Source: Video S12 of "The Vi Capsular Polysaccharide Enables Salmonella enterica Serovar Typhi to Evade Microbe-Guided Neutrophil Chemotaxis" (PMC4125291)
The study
The authors hold single human or mouse neutrophils on micropipettes, bring bacteria close to them in serum, and ask whether the Vi capsule of Salmonella Typhi and host complement affect the neutrophils' response.

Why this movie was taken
It is the wild-type member of a comparison with neutrophils from mice lacking the C5a receptor (C5aR). The neutrophil is from a wild-type BALB/c mouse, in medium with mouse serum. The bacteria are a non-capsulated S. Typhi mutant (ΔtviB-vexE, capsule biosynthesis and export genes deleted), clumped with anti-O9 serum. By the caption, neutrophil and bacterial clump are each pipette-held; one pipette is visible in the first and last frames. Single-panel, greyscale transmitted-light view with no fluorescent marker. Printed at top left: date, clock, a running count that matches seconds, and a value in cm H2O, probably pipette pressure. The clock spans 12 min over 235 frames (about 3 s apart on average). No scale bar; pipette inner diameter is given as 2–3 µm.

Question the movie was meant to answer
Does a wild-type mouse neutrophil change shape when non-capsulated S. Typhi are brought close, and if so, when and where?

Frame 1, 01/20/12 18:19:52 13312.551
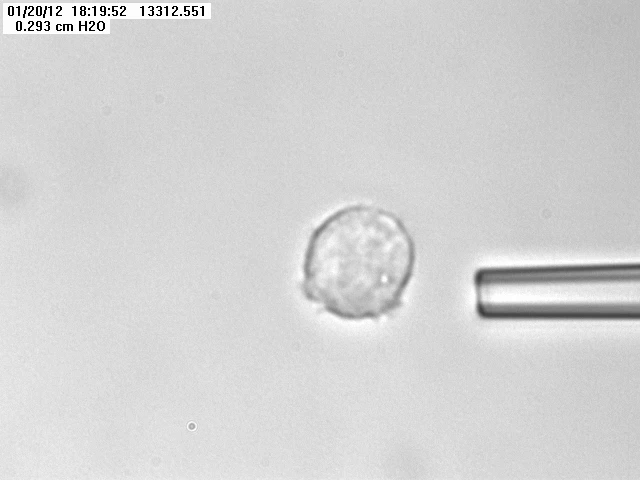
The neutrophil is near rest and has not yet met the bacteria. It is almost spherical, with a granular interior and only small surface folds along its lower margin, toward the pipette and on the opposite side. These could be stored membrane wrinkles or weak baseline ruffling, and one frame cannot tell which. The cell sits clear of the empty pipette mouth, so it is not yet held, and no bacterial clump is in view.

A circulating neutrophil stays round because cortical actomyosin tension pulls in its wrinkled, excess membrane. Chemoattractant binding to G-protein-coupled receptors breaks that symmetry: Rac and Arp2/3-driven actin assembly pushes out a pseudopod on the side facing the source. One such attractant is C5a, cut from serum C5 when complement is activated on a microbe. From other work, the Vi capsule limits complement deposition on S. Typhi, so this capsule-less mutant, with anti-O9 antibody on its exposed O antigen, should probably generate C5a in the mouse serum.

The experiment asks whether this wild-type cell, which has C5aR, senses the clump before contact. A protrusion aimed at the bacteria and following their position would indicate chemotaxis, whereas ruffling all round would suggest general activation or a response to handling.

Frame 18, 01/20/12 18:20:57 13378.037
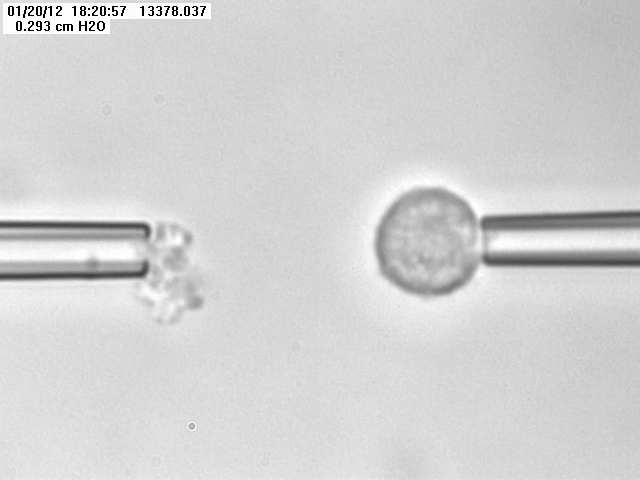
The neutrophil is now held and quiescent, giving a clean baseline as the bacteria arrive. It is on the pipette mouth by 18:20:09, and at first it is not smooth: a pale, pointed process about a fifth of a cell diameter long stands out from its lower flank, away from the pipette, until at least 18:20:15. No bacteria are in view yet, so this cell can make or retain an unaimed projection without them. The process is no longer there once the cell has been lifted to a new height and is sharp again at 18:20:24. The remaining folds, the last beside the pipette mouth, fade over the next 15 s or so, leaving a smooth, nearly perfect sphere. Cortical tension is evidently rounding the cell, so being held has not itself set off sustained ruffling. The lost structures look more like weak, transient ruffles, or light attachments to the chamber floor broken by lifting, than permanent wrinkles, though the focus shift could hide fine ones.

The bacterial clump, on its own pipette, enters at 18:20:45, opposite the held side, and by 18:20:48 is somewhat over one and a half cell diameters away. In the following 9 s the neutrophil forms no pseudopod on its bacteria-facing side. At this range any C5a made at the clump is probably below an effective level, or receptor signalling has not yet built enough actin to deform the cortex.

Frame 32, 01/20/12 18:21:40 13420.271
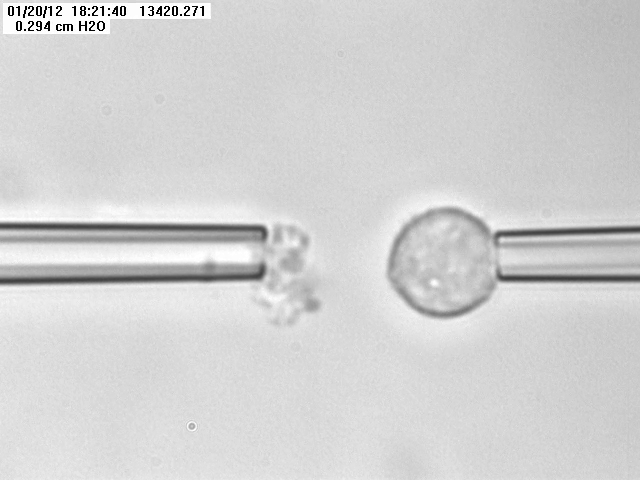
The neutrophil may be just starting to polarise toward the bacteria, without touching them. Between 18:21:13 and 18:21:19 the clump is brought to about two-thirds of a cell diameter away. The cell stays nearly round at first, but by 18:21:40 its bacteria-facing margin comes to a slight blunt corner, with a flatter stretch of cortex beside it. This could be the first local actin push against cortical tension, but it is too small to call a pseudopod unless it grows.

A small protein such as C5a should diffuse across this gap in well under a second, and the C5a cloud modelled around a serum-exposed particle settles within a few seconds [PMC5445147]. The roughly 20 s lag therefore more probably reflects a dose near threshold, or receptor signalling and actin assembly, than travel or slow build-up. In single human neutrophils the lag from placing a target to a clear pseudopod is typically about 60 s, with wide scatter [PMC5445147].

Around 18:21:16 a thin spike projects from the cell's lower flank, not toward the clump, and is gone within about 10 s. It looks like weak, undirected baseline activity or a trailing membrane tag.

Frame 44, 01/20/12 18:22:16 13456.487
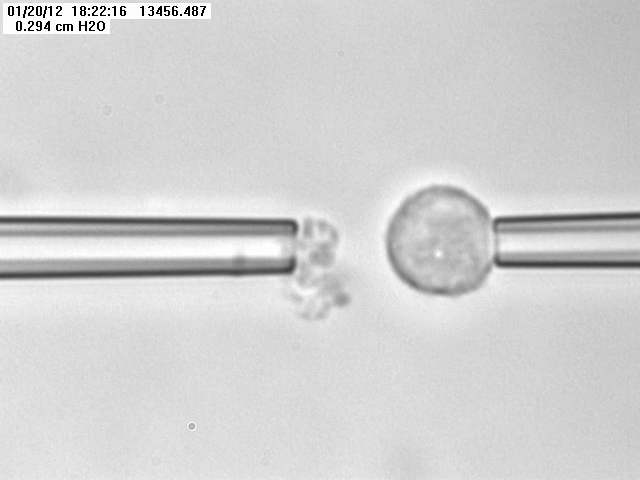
The neutrophil has not sustained any polarity toward the bacteria. The blunt corner on its bacteria-facing side relaxes within about 12 s, and at 18:22:16 the cell is again nearly round, so the possible first actin push in my last note was at most a brief fluctuation. Cortical tension still outweighs any local protrusive force.

From about 18:21:58 the margin looks finely scalloped, including on the side away from the clump and near the holding pipette. This may be low-level actin ruffling or membrane microfolds around the whole cell, which would suggest weak, unaimed activity rather than chemotaxis, though a focus shift could also reveal existing folds.

Between 18:22:10 and 18:22:16 the clump is moved in to about a third of a cell diameter, still without contact. A closer source should steepen and raise any C5a signal at the facing membrane. If the earlier dose was subthreshold, a pseudopod there could follow, but only seconds have passed.

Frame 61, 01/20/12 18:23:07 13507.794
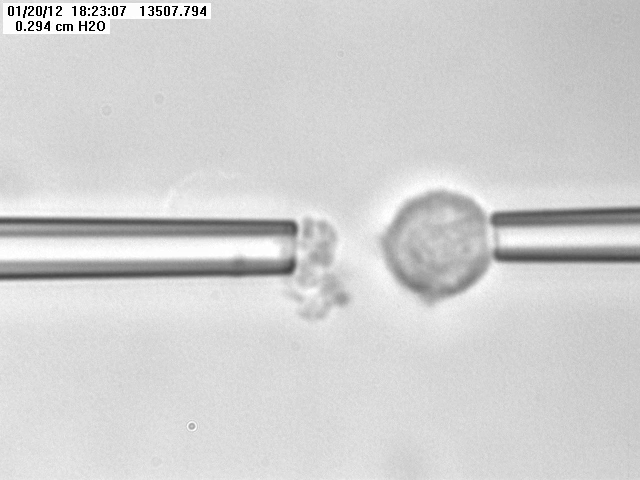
The neutrophil is now probably beginning to push out its cortex toward the bacteria, still without contact. It stays nearly round for about 25 s after the clump is brought close. From about 18:22:49 a small point appears on its bacteria-facing margin, and by 18:23:07 it is a distinct nub. Unlike the earlier corner, it has lasted about 18 s and sharpened, as expected if local Rac/Arp2/3 actin assembly is starting to overcome cortical tension. The delay after the approach would fit a closer source of C5a crossing threshold, though this movie cannot identify the attractant.

The response is not cleanly aimed. A second projection appears on the lower flank by 18:22:43, before the facing one, and broadens at its base by 18:22:58. It may be a weak competing front, or the flank spike seen around 18:21:19 coming back into focus. The cell has not committed to one front, and neither projection is yet a full pseudopod.

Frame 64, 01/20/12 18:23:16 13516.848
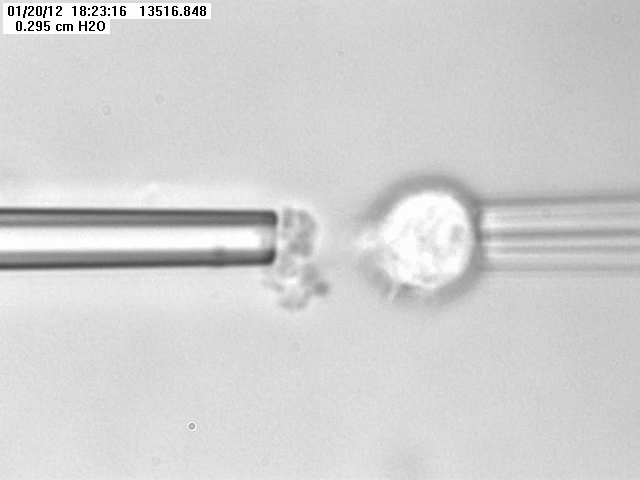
The neutrophil is probably extending the front it began on its bacteria-facing side. The nub now appears as a tapering protrusion reaching toward the clump, as expected if actin assembly is pushing the membrane out against cortical tension. How much of this is new growth is uncertain. It appears in the single step to 18:23:10, when cell and holding pipette go out of focus while the bacteria stay sharp, so the cell has been moved in height and a protrusion lying at another level may simply have come into view.

At 18:23:13 a faint pale strand continues from the tip nearly or quite to the edge of the clump, so a brief touch cannot be excluded, although cell and clump are not in the same focal plane and halos meet there. By 18:23:16 the clump has moved away by roughly a fifth of a cell diameter and the strand is gone; the tip is not dragged after it, so there was no firm attachment. The cell's sudden brightening is defocus, not degranulation.

The flank activity persists, now resolved as folds with a thin spike, so it is a real surface structure rather than only a refocusing effect. It competes with the facing front, though the latter is now broader.

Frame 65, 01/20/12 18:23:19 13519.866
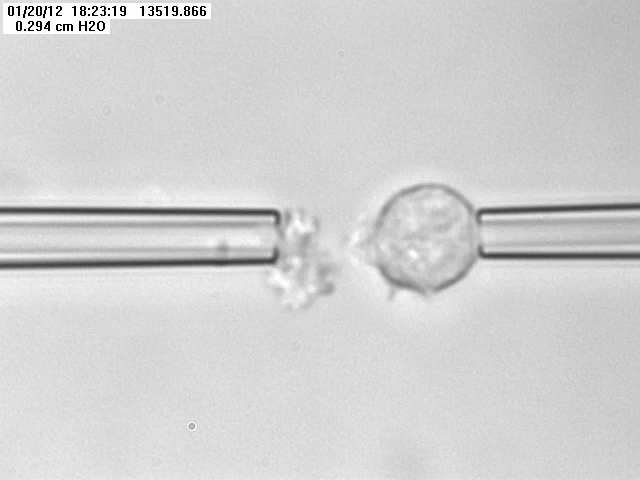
The neutrophil does have a real protrusion on its bacteria-facing side. With the cell body back in focus, a pale, irregular extension still projects roughly a quarter of a cell diameter toward the clump, leaving a clear gap of about the same width. Because it survives the focus change, it is not a defocus artefact as my last note allowed, though its length has not clearly increased in these 3 s. It is fainter than the granular body, as expected of an actin-rich front that excludes granules. It is also softer than the cell's rim, so it probably lies partly above or below the cell's midplane, which may be why it seemed to appear so abruptly.

The rest of the cortex remains nearly round, so tension still holds the body while the front pushes out locally. The lower flank keeps its thin spike and a small separate peak, but both are smaller than the facing front. The balance now favours directed sensing at a distance, probably of a diffusing attractant such as C5a, though a passing touch a few seconds earlier is not ruled out.

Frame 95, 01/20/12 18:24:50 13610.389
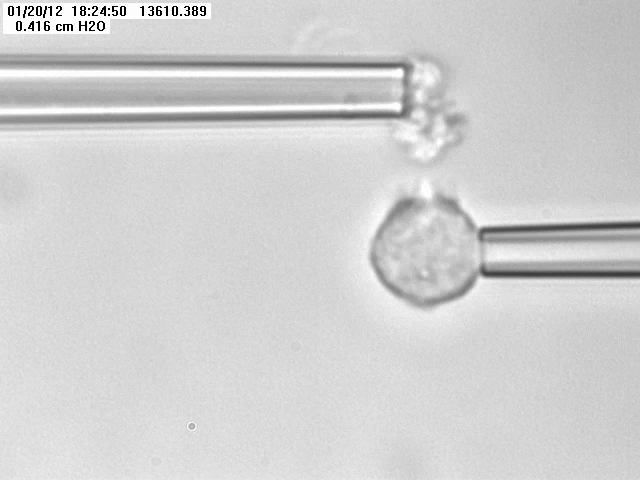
The neutrophil has reoriented toward the bacteria without touching them, the best evidence so far for chemotactic sensing. The clump is drawn far off at 18:23:25 and by 18:23:34 sits about a quarter turn round the cell, half a cell diameter away. The old front does not follow, and at first it does not shrink: by 18:23:37 it has spread from a narrow extension into a broader, ruffled fan. It then pulls in, drawing the body into a blunt taper around 18:23:50, is a small knob by 18:24:05 and is almost gone by 18:24:20. The flank spikes go too, shortly after a small step up in pipette pressure at 18:23:37, leaving a nearly round cell. The clump is meanwhile eased in to about a third of a cell diameter. A slight peak facing it at 18:24:35 becomes, by 18:24:50, a distinct protrusion flanked by small ruffles.

The cell thus dismantles one front and builds another, rather than steering the first round. In human neutrophils a target moved in a wide arc likewise makes the cell retract one pseudopod and form another, whereas a target kept in range and moved slowly is followed [PMC5445147]. Probably receptor signalling faded where attractant fell, letting actin disassemble and cortical tension pull the membrane back, while Rac/Arp2/3 activity rose on the newly exposed side. The roughly one-minute lag fits that turnover better than diffusion. Because the front tracks the source, fixed polarity is now unlikely, and the pressure step, which acts at the pipette, cannot explain where the new front forms; C5a remains a candidate, unproven here.

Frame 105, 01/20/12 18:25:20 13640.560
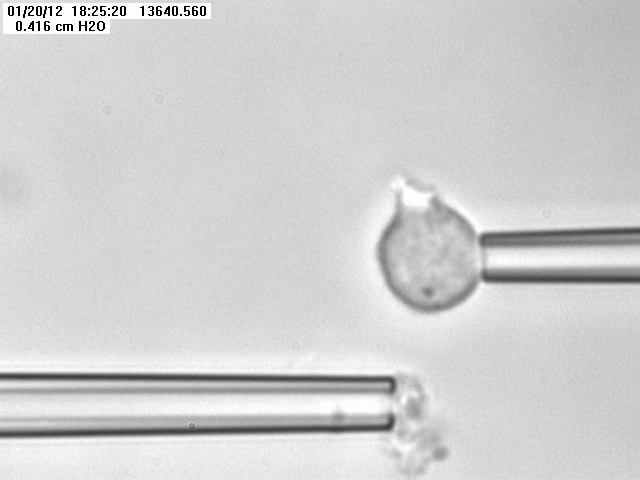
The neutrophil keeps building its front where the bacteria used to be. The clump is moved away by 18:24:59 and is on the opposite side by 18:25:05, about two-thirds of a cell diameter off. Yet the old protrusion grows from a narrow peak into a ruffled, broader-based pseudopod by 18:25:20, roughly doubling in projected area and drawing the nearby body into a shoulder. Slight defocus may exaggerate its brightness, but not this change in shape. The facing side stays smooth and round.

The C5a cloud modelled around a particle disperses within seconds of its removal [PMC5445147], so this growth probably reflects internal momentum: Rac/Arp2/3 activity and positive feedback, once established, can outlast receptor input. An established front may also restrain a rival elsewhere. The first front did much the same, spreading for 10 s or more after its source left before it drew in, so this looks like a repeatable habit of the cell rather than a new state. Front position therefore reports recent, not current, source position. If chemotaxis is right, this front should collapse and another form opposite; continued growth here would instead favour locked-in polarity.

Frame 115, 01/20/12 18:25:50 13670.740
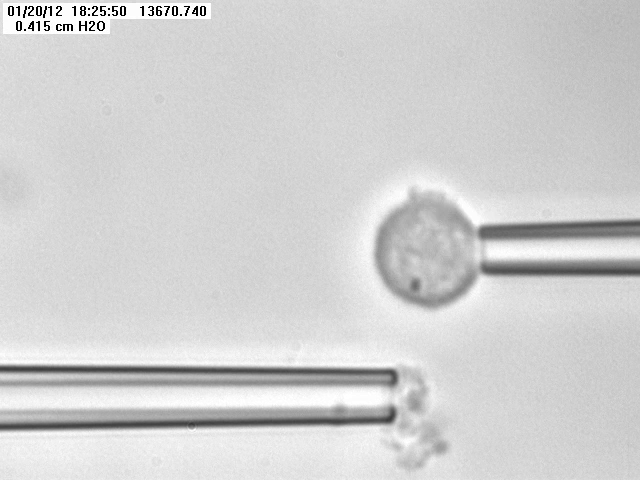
The neutrophil is dismantling the front that faced the bacteria's former position, which fulfils half of the chemotaxis prediction and makes locked-in polarity unlikely. The pseudopod holds through 18:25:26, then shortens. By 18:25:35 it is reduced to low ruffles and a thin spike, and by 18:25:50 the shoulder has merged into a nearly round body with only small folds left.

Shrinkage starts about 30 s after the clump left, much as with the first front, and most of it takes some 15 s. Probably the feedback sustaining Rac/Arp2/3 activity ran down without receptor input, so actin disassembled and cortical tension drew the membrane in. A dark intracellular body shifts sideways late on, so the cell may have turned slightly, but the front had mostly collapsed by then.

No new front has formed opposite. The bacteria-facing margin is at most slightly pointed at 18:25:50, too little to call protrusion. Spontaneous collapse remains possible until a front forms there.

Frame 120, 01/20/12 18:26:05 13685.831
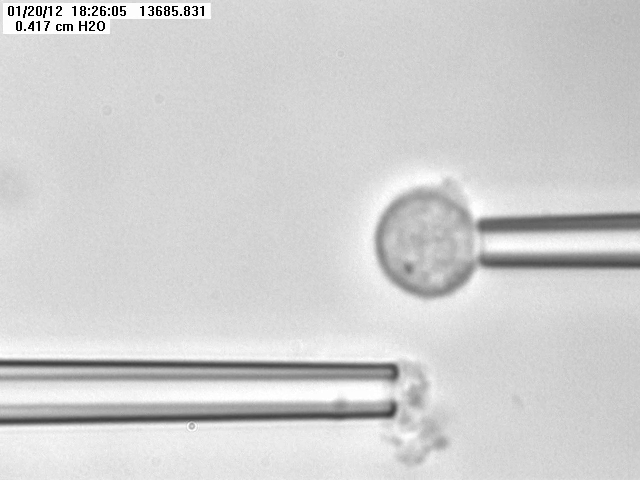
The neutrophil has not built a new front toward the bacteria, about a minute after they were moved to its opposite side. Its facing margin is smooth and round, so the slight point at 18:25:50 was not an early protrusion. That lag resembles the earlier reorientation, but the clump is still over half a cell diameter away, a range that also gave no sustained front early on. Subthreshold attractant could therefore explain the silence as well as slow actin assembly could.

The old front's remnant persists as a pale, low fold with a small peak, and shifts steadily round the cell toward the holding pipette. The dark intracellular body moves in the same rotational sense, so the cell is probably turning on the pipette and carrying the remnant with it. The remnant appears to move further, so ruffle remodelling or an out-of-plane turn may contribute. Collapse is thus incomplete, and this shift should not be read as steering.

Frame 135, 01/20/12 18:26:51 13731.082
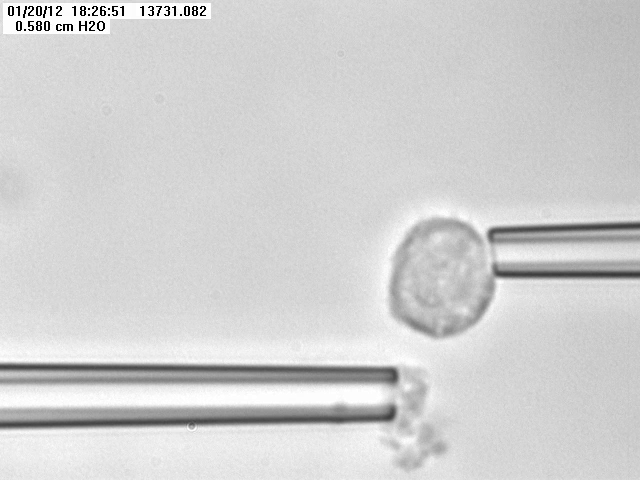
The neutrophil finishes withdrawing its old front and may be starting to polarise toward the bacteria, without touching them. The pale remnant shrinks through 18:26:20 and is essentially gone by 18:26:35, so the incomplete collapse in my last note was only a slow finish.

From 18:26:26 the cell lengthens slightly along the axis toward the clump. By 18:26:51 its facing margin is angular, with a blunt corner and small folds nearby. Local Rac/Arp2/3 actin assembly against cortical tension could produce this, but there is no clear pseudopod, and the earlier blunt corner relaxed. The pressure reading rises only after elongation is visible, so that adjustment did not start it.

The cell body also shifts toward the bacteria across the pipette mouth, mainly between 18:26:20 and 18:26:35, narrowing the gap to about a quarter of a cell diameter. This could be passive rolling or slipping rather than crawling, since a held cell has little to pull on. Either way, the facing cortex should now sense more attractant.

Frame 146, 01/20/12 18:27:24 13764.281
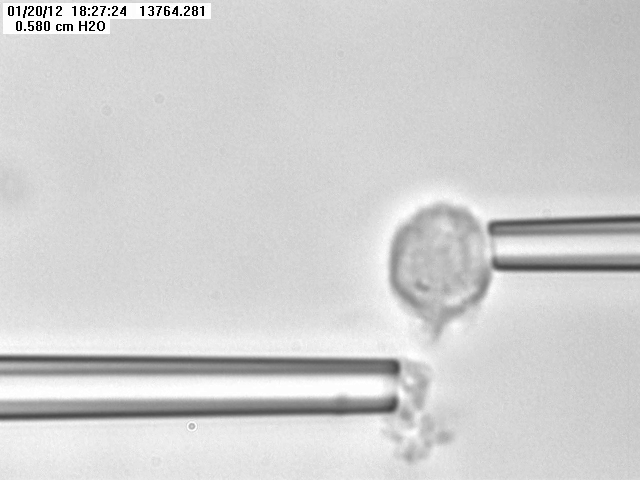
The neutrophil has now built a front toward the bacteria in their new position, without contact, which fulfils the second half of the chemotaxis prediction. A small peak forms on the facing margin by 18:27:03 and sharpens through 18:27:12. It lengthens into a thin spike by 18:27:18, then becomes a broader-based, tapering protrusion about a quarter of a cell diameter long by 18:27:24. Probably local Rac/Arp2/3 actin assembly has overcome cortical tension there, then recruited neighbouring cortex into the front. Pale folds beside it and fine scalloping on the far side suggest weaker activity elsewhere, but only the facing side extends clearly.

This front took about two minutes after the clump's move, against one minute before, but appeared within about 40 s of the gap narrowing. That fits a range-limited diffusing attractant better than a fixed reorientation delay. Fronts have now followed three source positions, making locked-in polarity or chance very unlikely. C5a remains plausible, but only the C5aR-deficient comparison can test it.

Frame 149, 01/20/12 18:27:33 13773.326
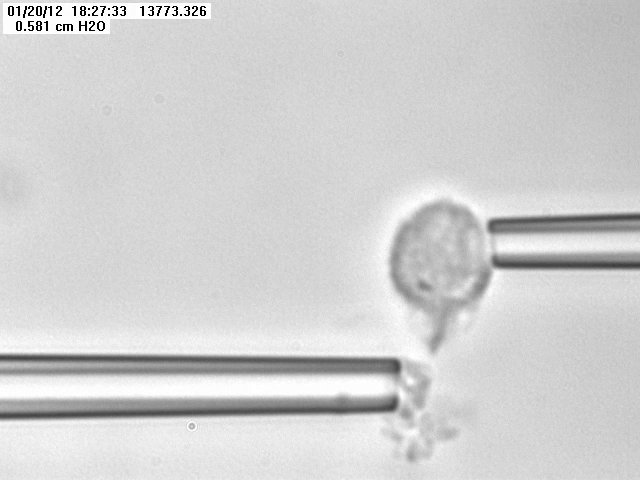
The neutrophil keeps extending the front that faces the bacteria, and its tip nearly reaches them. Over 9 s the protrusion lengthens from about a quarter to nearly half a cell diameter and leans slightly toward the nearest part of the clump. Only a small gap remains, with no clear contact yet. The clump stays still, the cell moves slightly away with its holding pipette and the pressure is steady, so the advance must come from the cell itself, probably through continued actin assembly at the tip.

The tip gains ground in each step, roughly 0.1 µm/s if scaled from the pipette bore. This is slow but plausible for actin-driven protrusion. As the tip nears the source, stronger local receptor input could reinforce its growth.

The front is now a narrow shaft with pale folds beside its base. These may be parts of one thin, granule-free pseudopod, with the shaft a thicker or edge-on ridge. The rest of the cortex stays rounded, so protrusion remains confined to the facing side.

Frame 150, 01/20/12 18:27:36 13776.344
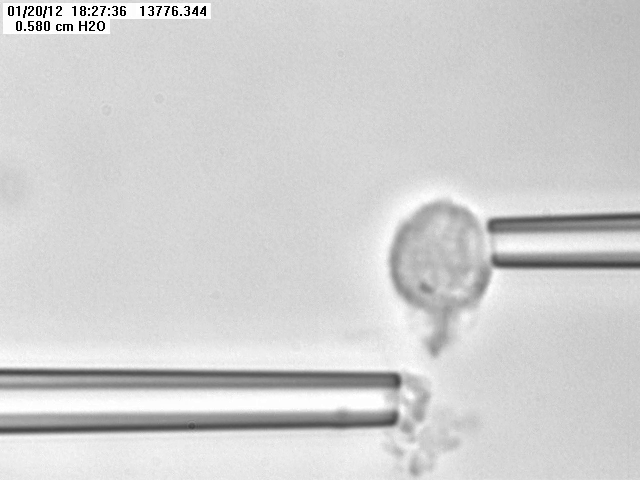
The neutrophil keeps its front at nearly the same length as the bacteria are drawn away. The clump moves off with its pipette by roughly a sixth of a cell diameter, while the protrusion's tip advances only slightly. The tip is not dragged along with the clump, so the two were probably not firmly attached. This supports growth without contact and argues against a pulled membrane tether.

The tip changes from a point to a blunt, irregular knob, and the shaft becomes more uneven. Actin assembly may be spreading sideways at the tip, as in a small ruffle, although a slight tilt or focus change could contribute. The body stays round, so cortical tension still confines protrusion to this side.

Three seconds is too short to read a response to the retreat, because earlier fronts outlasted their source by 15 s or more. If the clump stays away, this front should eventually shrink.

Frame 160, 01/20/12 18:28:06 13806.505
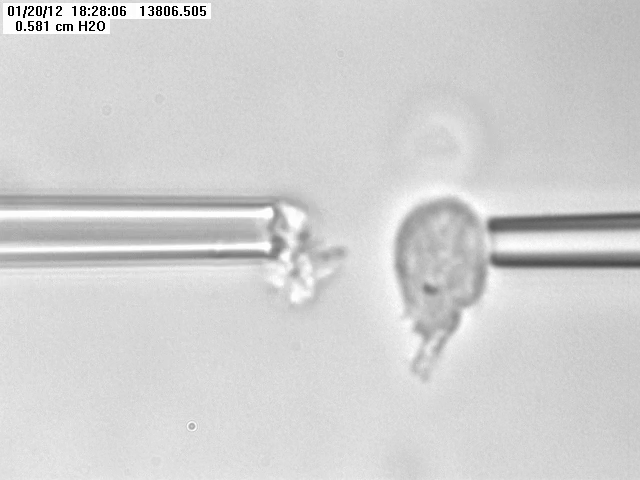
The neutrophil has turned its front into a true pseudopod, drawing the body into a pear shape. While the bacteria stay close to the tip, growth goes mostly into width. The base broadens and ruffles by 18:27:51, and by 18:28:00 the body tapers into it, so the small retreat in my last note did not remove the stimulus. Probably spreading Rac/Arp2/3 activity recruited neighbouring cortex, and cytoplasm followed as local tension was overcome.

Between 18:28:00 and 18:28:06 the clump is moved about a quarter turn round the cell, at least half a cell diameter away and in a different focal plane. The pseudopod still points to the old site, and its tip is now longer, with two thin parallel strands. These could be the edges of a folded sheet; brief contact, pulling or a captured bacterium cannot be excluded. As before, the front outlasts its source, and the newly facing side remains smooth.

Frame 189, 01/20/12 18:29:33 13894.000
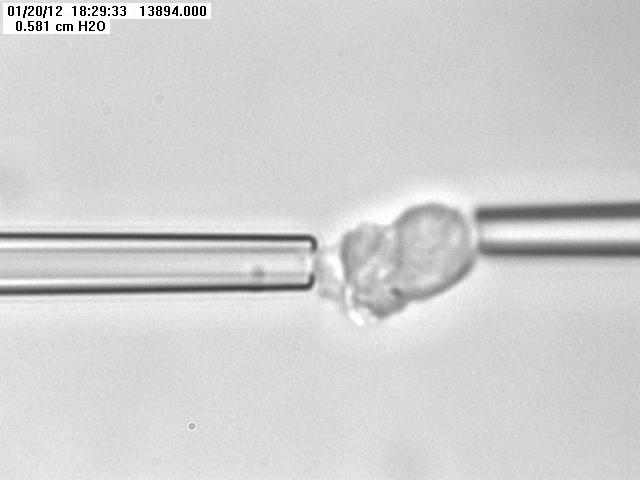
The neutrophil has switched from sensing the bacteria to gripping them, and is probably beginning to engulf them. Its old pseudopod nearly keeps its length until about 18:28:24, some 20 s after the clump was moved, then shortens and is down to low ruffles by 18:28:51, another collapse consistent with lost receptor input.

Before that remnant has gone, a new front starts facing the clump. As the bacteria are eased closer, the facing margin comes to a point by 18:28:42 and a broad blunt cone by 18:28:48, with a small gap still visible. This is the fourth facing shape change, again before clear contact, though it overlaps the last of the old front and the cell may also be turning on its pipette. Contact looks likely by 18:29:03. A broad lobe then spreads over the bacteria by 18:29:18, and by 18:29:33 it hides most of the clump, leaving bacteria exposed at its edge and at the pipette mouth. The gap between the pipettes stays nearly constant, so the cell is advancing by itself. The rounded body narrows behind a waist as cytoplasm probably flows into the lobe.

This shape suggests a phagocytic cup, though overlap cannot show complete enclosure. Anti-O9 antibody and C3 fragments probably now engage Fcγ receptors and complement receptors such as CR3, so this growth no longer reports attractant sensing alone.

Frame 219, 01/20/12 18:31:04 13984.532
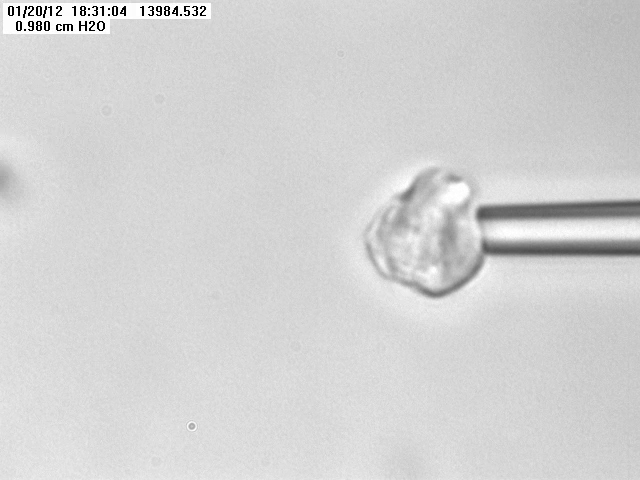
The neutrophil has taken the bacteria from their pipette and is probably completing phagocytosis. By 18:29:40 that pipette has been withdrawn but the clump remains with the cell, confirming firm attachment, probably through Fcγ receptors and CR3. The waist fills in over the next 10 s, so cell body and cup form one ovoid mass by 18:29:49. Cortical tension and actomyosin contraction probably draw the lobe and its cargo inward after actin has pushed the cup outward.

A faint fringe of bacteria stays exposed on the far side at 18:30:04 but is no longer distinct by 18:30:19, and the cell shortens further toward the holding pipette. Internalisation fits best, though transmitted light cannot prove the cup has sealed.

The cell does not return to a smooth sphere. Folds persist where the bacteria entered. From about 18:30:30 a bulge with a bright inclusion grows beside the holding pipette, after the pressure reading rises in steps from 0.58 to 0.98 cm H2O between 18:29:46 and 18:30:04 and the loosely held cell settles back against the mouth. Part of the bulge may therefore be cell body displaced by handling rather than a new protrusion. The inclusion may be a vacuole or refractile cargo; this is not chemotactic aiming, since no outside clump is visible. Sharper focus exaggerates the coarser interior texture.

